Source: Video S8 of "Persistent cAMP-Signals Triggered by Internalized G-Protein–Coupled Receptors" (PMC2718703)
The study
The authors study signalling by the receptor for thyroid-stimulating hormone (TSH), a G-protein-coupled receptor that raises cAMP, in thyroid follicles and single thyroid cells from mice. They also test drugs and treatments meant to block endocytosis.

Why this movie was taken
It is the control for two companion movies in which cells were treated with hypertonic sucrose or with dynasore (a dynamin inhibitor). Here living primary mouse thyroid cells got 3 µg/ml TSH labelled with the red dye Alexa594, with no endocytosis inhibitor, and were rapidly washed with fresh medium before imaging. The caption does not give the stimulation time; in the companion movies it was 20 min. Single grey-scale panel: bright signal is TSH-Alexa594. It was filmed by TIRF microscopy set to a high penetration depth, which also shows the cytoplasm near the membrane; these cultured cells are very thin. 21 frames, 10 s apart, played at one frame per second. No clock or scale bar; the mouse genotype is not stated.

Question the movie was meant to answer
Without an inhibitor, where is the labelled TSH in the cell, and does its distribution change during filming?

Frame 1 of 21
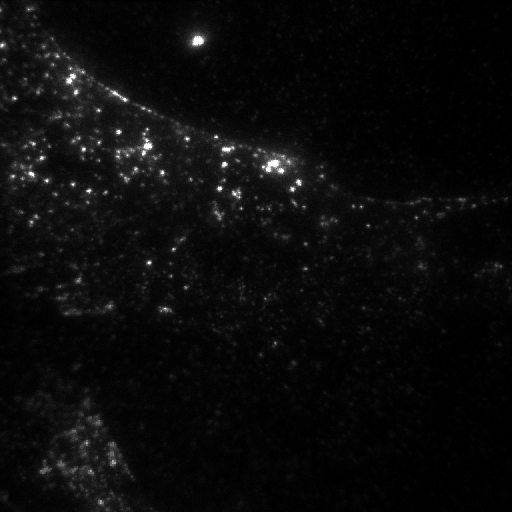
These are thyroid cells carrying the TSH receptor, which sits in the plasma membrane and, when TSH binds, drives Gs and adenylyl cyclase to make cAMP, the signal that promotes thyroid hormone production and release. In other cells, many activated G-protein-coupled receptors are gathered into clathrin-coated pits, cut free by dynamin and carried into endosomes, from which they may recycle or go on to lysosomes. Here endocytosis is left free to run, so the labelled hormone should show where the ligand, and presumably any receptor still bound to it, ends up.

At this moment the TSH is already unevenly distributed. Much of it sits in discrete puncta across the thin cytoplasm of the large cell, from diffraction-limited dots to bigger, brighter clusters near the margin, as expected if the cell has packed hormone into endosomes before filming. A fine, beaded line along the free edge suggests that some TSH remains on the plasma membrane, seen edge-on. A neighbouring cell or lobe also carries dense puncta.

Because deep TIRF captures both the basal membrane and nearby cytoplasm, one frame cannot separate endosomes from coated pits or surface clusters. Long, directed movements would favour free vesicles; immobility would leave the question open.

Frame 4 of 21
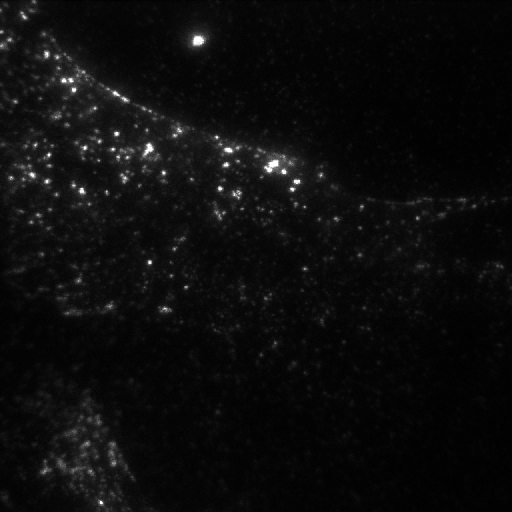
The cell is moving part of its TSH load around the thin cytoplasm, which favours the endosome reading for those puncta. Over 30 s, bright puncta just inside the upper margin draw together, then separate into a group of three, and deeper in the cell neighbouring puncta close up and the clusters change shape. Coated pits still attached to the membrane would be expected to stay nearly fixed, so these are probably vesicles shuttling in short steps, perhaps on microtubules. A fixed bright particle outside the cell rules out stage drift.

The movements are local, with no shared direction. At 10 s per frame, puncta that meet could be fusing or merely overlapping.

Other TSH stays put: the beaded edge, the large cluster near the margin and most of the neighbour's puncta barely shift. The edge fits hormone still on the plasma membrane; the stationary puncta could be tethered endosomes, pits or surface clusters. Overall, TSH remains both at the edge and in puncta.

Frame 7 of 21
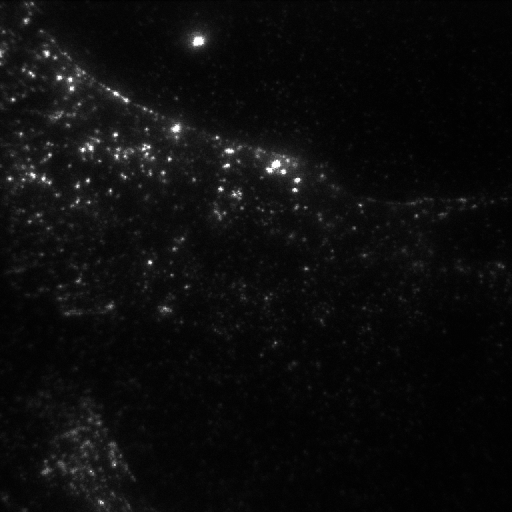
The cell keeps re-sorting TSH that it has probably already internalised, with bright carriers gathering in one place and breaking up in another. Just inside the free edge, a few faint puncta give way within 10 s to one intense, compact spot, which then holds for the next 20 s. Deeper in, a bright cluster shrinks step by step into several dim puncta, and a second one to its lower left loosens in the same way. Clathrin pits would not be expected to do this, so these are probably endosomes clustering, separating or dividing.

The edge spot could be a carrier that arrived from the interior or rose closer to the coverslip, or small vesicles that came together; no track between frames decides it. Its persistence argues against hormone being released there by exocytosis, which should spread and fade.

The beaded edge and the neighbour's puncta hardly change, so there is no visible wholesale transfer from membrane to interior.

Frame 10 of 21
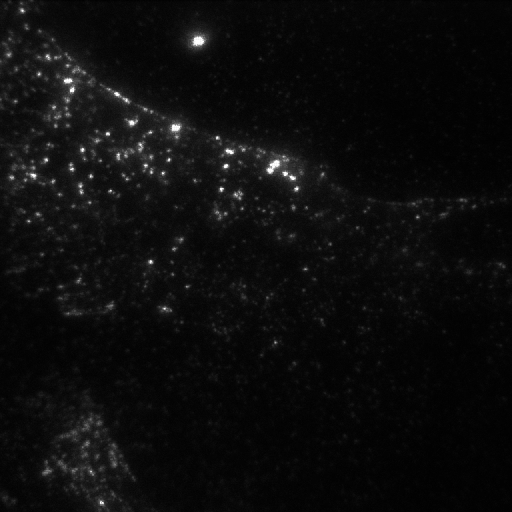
The cell goes on regrouping TSH carriers over tens of seconds, and some of the new groupings last. Of three puncta beneath the upper margin, two close up within 10 s and stay paired for the next 20 s, which fits endosomes docking or beginning to fuse, although two unresolved neighbours would look the same. Just below them, a hazy group tightens, then scatters into separate dots, so other contacts are brief.

Further along, a bright cluster appears in the last 10 s where almost nothing was visible before. Lateral transport, a rise toward the coverslip or rapid gathering could each explain it; fresh uptake of surface TSH is less likely, since a single coated vesicle should be small and dim.

The large cluster by the margin, which I called stationary, also rearranges as two members draw together, supporting loosely held endosomes there. The compact edge spot persists, further weakening exocytic release. The beaded edge and the neighbour's puncta hardly change, so TSH is being redistributed mainly among carriers, with no obvious net uptake or loss.

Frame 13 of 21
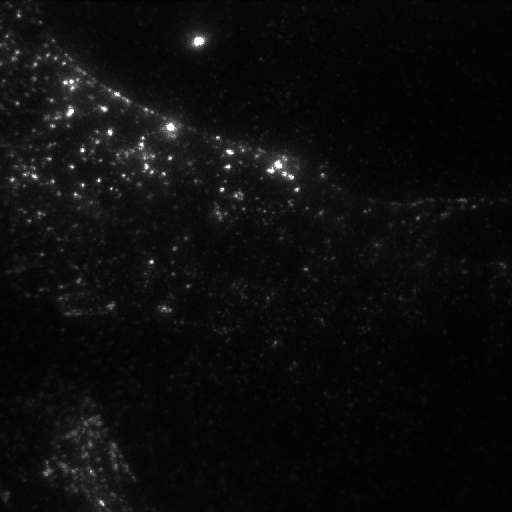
The cell now carries one TSH-bearing cluster along a sustained path, the clearest sign so far of active transport. A bright carrier beneath the free edge, probably the one that had newly appeared in the last note, travels roughly parallel to the edge toward the three upper puncta. It keeps the same direction through 30 s, with a fast first step and slower later ones. A membrane-anchored pit would not be expected to do this, so it is probably an endosome drawn by a motor along a cytoskeletal track.

The pair I suggested might be docking or fusing opens again into two distinct dots, making fusion unlikely. Below it, scattered puncta give way in the last 10 s to one intense spot, by clustering, arrival or a rise toward the coverslip.

The compact edge spot creeps slightly the same way and gains a faint halo, but stays bright, so hormone release is still not shown. The beaded edge and the neighbour's puncta persist, giving no sign of net uptake or loss.

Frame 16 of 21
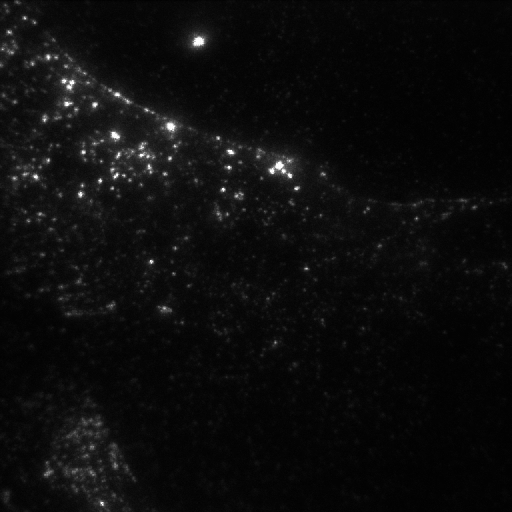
The cell halts one TSH carrier and appears to send another the opposite way, so transport here starts, stops and runs in both directions. The carrier that had travelled along the free edge takes one more step, then stays almost still for 20 s, short of the upper trio. Below it, the intense spot that formed in the last note barely moves for 10 s, then disappears from its place just as a spot of similar brightness appears about midway to a bright neighbour. Ten seconds later the midway spot is gone and the neighbour has shifted and become about half as bright again. One endosome probably ran roughly parallel to the edge, against the first carrier's direction, and docked or fused, though identity across 10 s gaps is inferred. Opposing microtubule motors could explain such two-way traffic.

Deeper in, a loose cluster spreads into many dim puncta, so gathering and dispersal continue side by side. The edge spot loses most of its halo but keeps a bright core, so wholesale release remains unlikely. The beaded edge and neighbouring cell barely change, leaving TSH in both places.

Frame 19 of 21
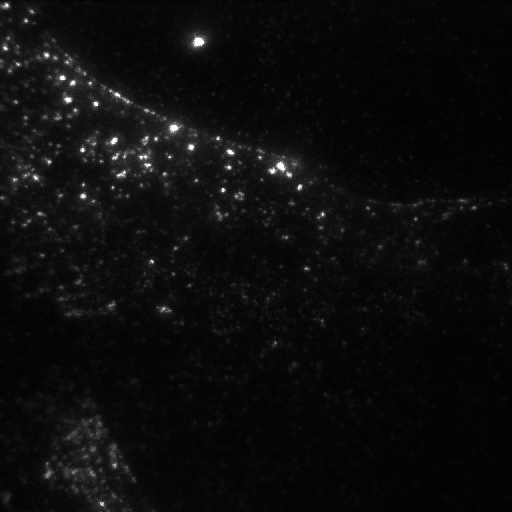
The cell again splits and recombines its TSH carriers, suggesting that many of these contacts are reversible. The enlarged inner cluster loses nearly half of its brightness within 10 s, leaving a small pair, then closes up again and partly rebrightens over 20 s. Lasting fusion, one option I gave, now looks less likely than brief docking or overlap, though a change in distance from the coverslip could add to the dimming. At 20 s an intense spot appears beneath the compact edge spot and holds for the next 10 s. It could carry TSH back from that cluster, but no track links them, and a rise toward the coverslip fits too.

In the upper trio, one punctum leaves in the first 10 s and probably joins a punctum deeper in the cell, where one brighter spot then holds for 20 s; the other two stay behind.

The halted carrier stays parked, while the edge spot slips slightly back along the margin, still bright. The beaded edge and the neighbour's puncta persist, so movement among carriers still brings no obvious net transfer of TSH.

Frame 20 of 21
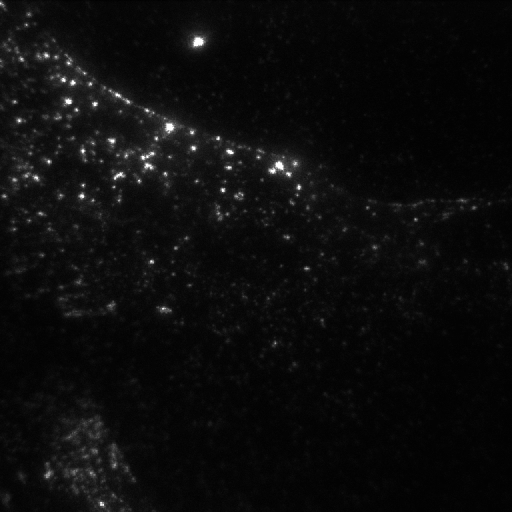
The cell keeps shuffling its TSH carriers without shifting the overall balance. The compact edge spot steps along the margin toward the upper puncta, reversing the slip in the last note while the particle outside the cell stays fixed. It remains bright and compact, as expected of a carrier nudged back and forth, perhaps by opposing motors, rather than one releasing hormone at the membrane.

The intense spot that had appeared beneath it loses about a third of its brightness, while a faint punctum between that spot and the free edge brightens almost threefold. The gain is close to the loss, so one carrier may have passed part of its TSH to another or divided, although two independent changes in depth would look the same.

Farther in, the partly recovered cluster dims again by about a quarter, which again fits loose contact better than lasting fusion but could also be a change in depth. A hazy group between it and the edge spot disappears, while puncta just below line up into a short chain. They could be the same carriers, but 10 s is too long to track them. Beside the large marginal cluster, a punctum sharpens where there was only haze, by gathering, arrival or a rise toward the coverslip.

The halted carrier stays parked. The beaded edge and neighbouring cell persist, so TSH still occupies both edge and puncta.

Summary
TSH binds its receptor on thyroid cells, and the receptor drives Gs and adenylyl cyclase to make cAMP. In other cells, activated receptors of this family are often carried by clathrin and dynamin into endosomes. In mouse thyroid cells, later work found internalized TSH first in early endosomes and then increasingly in the trans-Golgi network (PMC5585343). Here, hormone was already in many puncta at 0 s, with some along the cell edge, so any bulk uptake came before filming.

Over the next 190 s the cell mainly redistributed this load. Just inside the free edge, puncta brightened from 0 s and gave one compact, intense spot by 40 s, which persisted to 190 s with only small shifts. At about 90 s one cluster appeared deeper in, travelled parallel to the edge and halted by about 130 s. Between 130 and 150 s another carrier probably ran the opposite way, again roughly parallel to the edge. The inner cluster it may have joined brightened at 150 s, lost nearly half of that by 160 s, partly recovered and dimmed again, which fits reversible contacts between endosomes or changes in depth. The beaded edge and the neighbour's puncta persisted throughout.

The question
The movie largely answers this for one field. Without an inhibitor, labelled TSH lies in abundant puncta across the thin cytoplasm, plus a beaded line at the edge (frames 1 to 20). Many puncta move, gather and separate, most clearly in frames 4 to 7, 10 to 16 and 16 to 20, which favours mobile endosomes over fixed coated pits. About 9% of the bright puncta had left their place or lost at least half of their brightness after 10 s, and about a third after 90 s. By the same measure, 1% or fewer did so in the companion sucrose and dynasore movies, where much of the TSH lies in lines and streaks. That difference fits a need for endocytosis to produce the mobile puncta, though it compares one field each.

Positions therefore change, but the balance between edge and puncta shows no obvious shift. The beaded edge varies by about a tenth around its mean, and the cell's total signal falls slightly, which bleaching or focus could explain.

Most movement is in the part of the large cell packed with bright puncta. Stationary puncta remain ambiguous, since deep TIRF shows membrane and nearby cytoplasm together and no compartment is marked. Uptake itself, recycling and receptor position are not shown.

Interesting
1. The beaded edge, the large marginal cluster and nearby parked puncta slide slowly the same way, along the free edge (frames 1 to 20). The particle outside moves only about a third as far, so a little of this is stage drift and the rest belongs to the cell. The streaks in the lower part of the cell move no more than the particle. The margin may be flowing or sliding while other parts stay anchored. I am moderately sure of the slide, not its cause. Co-imaging actin and a membrane marker, with myosin inhibition, would test it.

2. Short, nearly parallel streaks of TSH in the lower part of the large cell keep their shape and place from frame 1 to 20. They could be membrane folds, cell borders or hormone stuck beneath the cell. Similar parallel streaks are prominent in the companion sucrose movie, which leans toward surface hormone. I am sure of the immobility only. Membrane and adhesion markers, an acid wash and receptor-null cells would help.

3. The compact edge spot lasts about two and a half minutes without dispersing. It could be a tethered endosome or sorting site. Whether it signals is speculation: in mouse thyroid cells, receptor-driven Gs activity was found on retromer and trans-Golgi membranes and almost never with Rab5 or Rab11 (PMC5585343). Rab5, retromer and trans-Golgi markers, faster imaging, nocodazole and a local sensor of active Gs would test this.

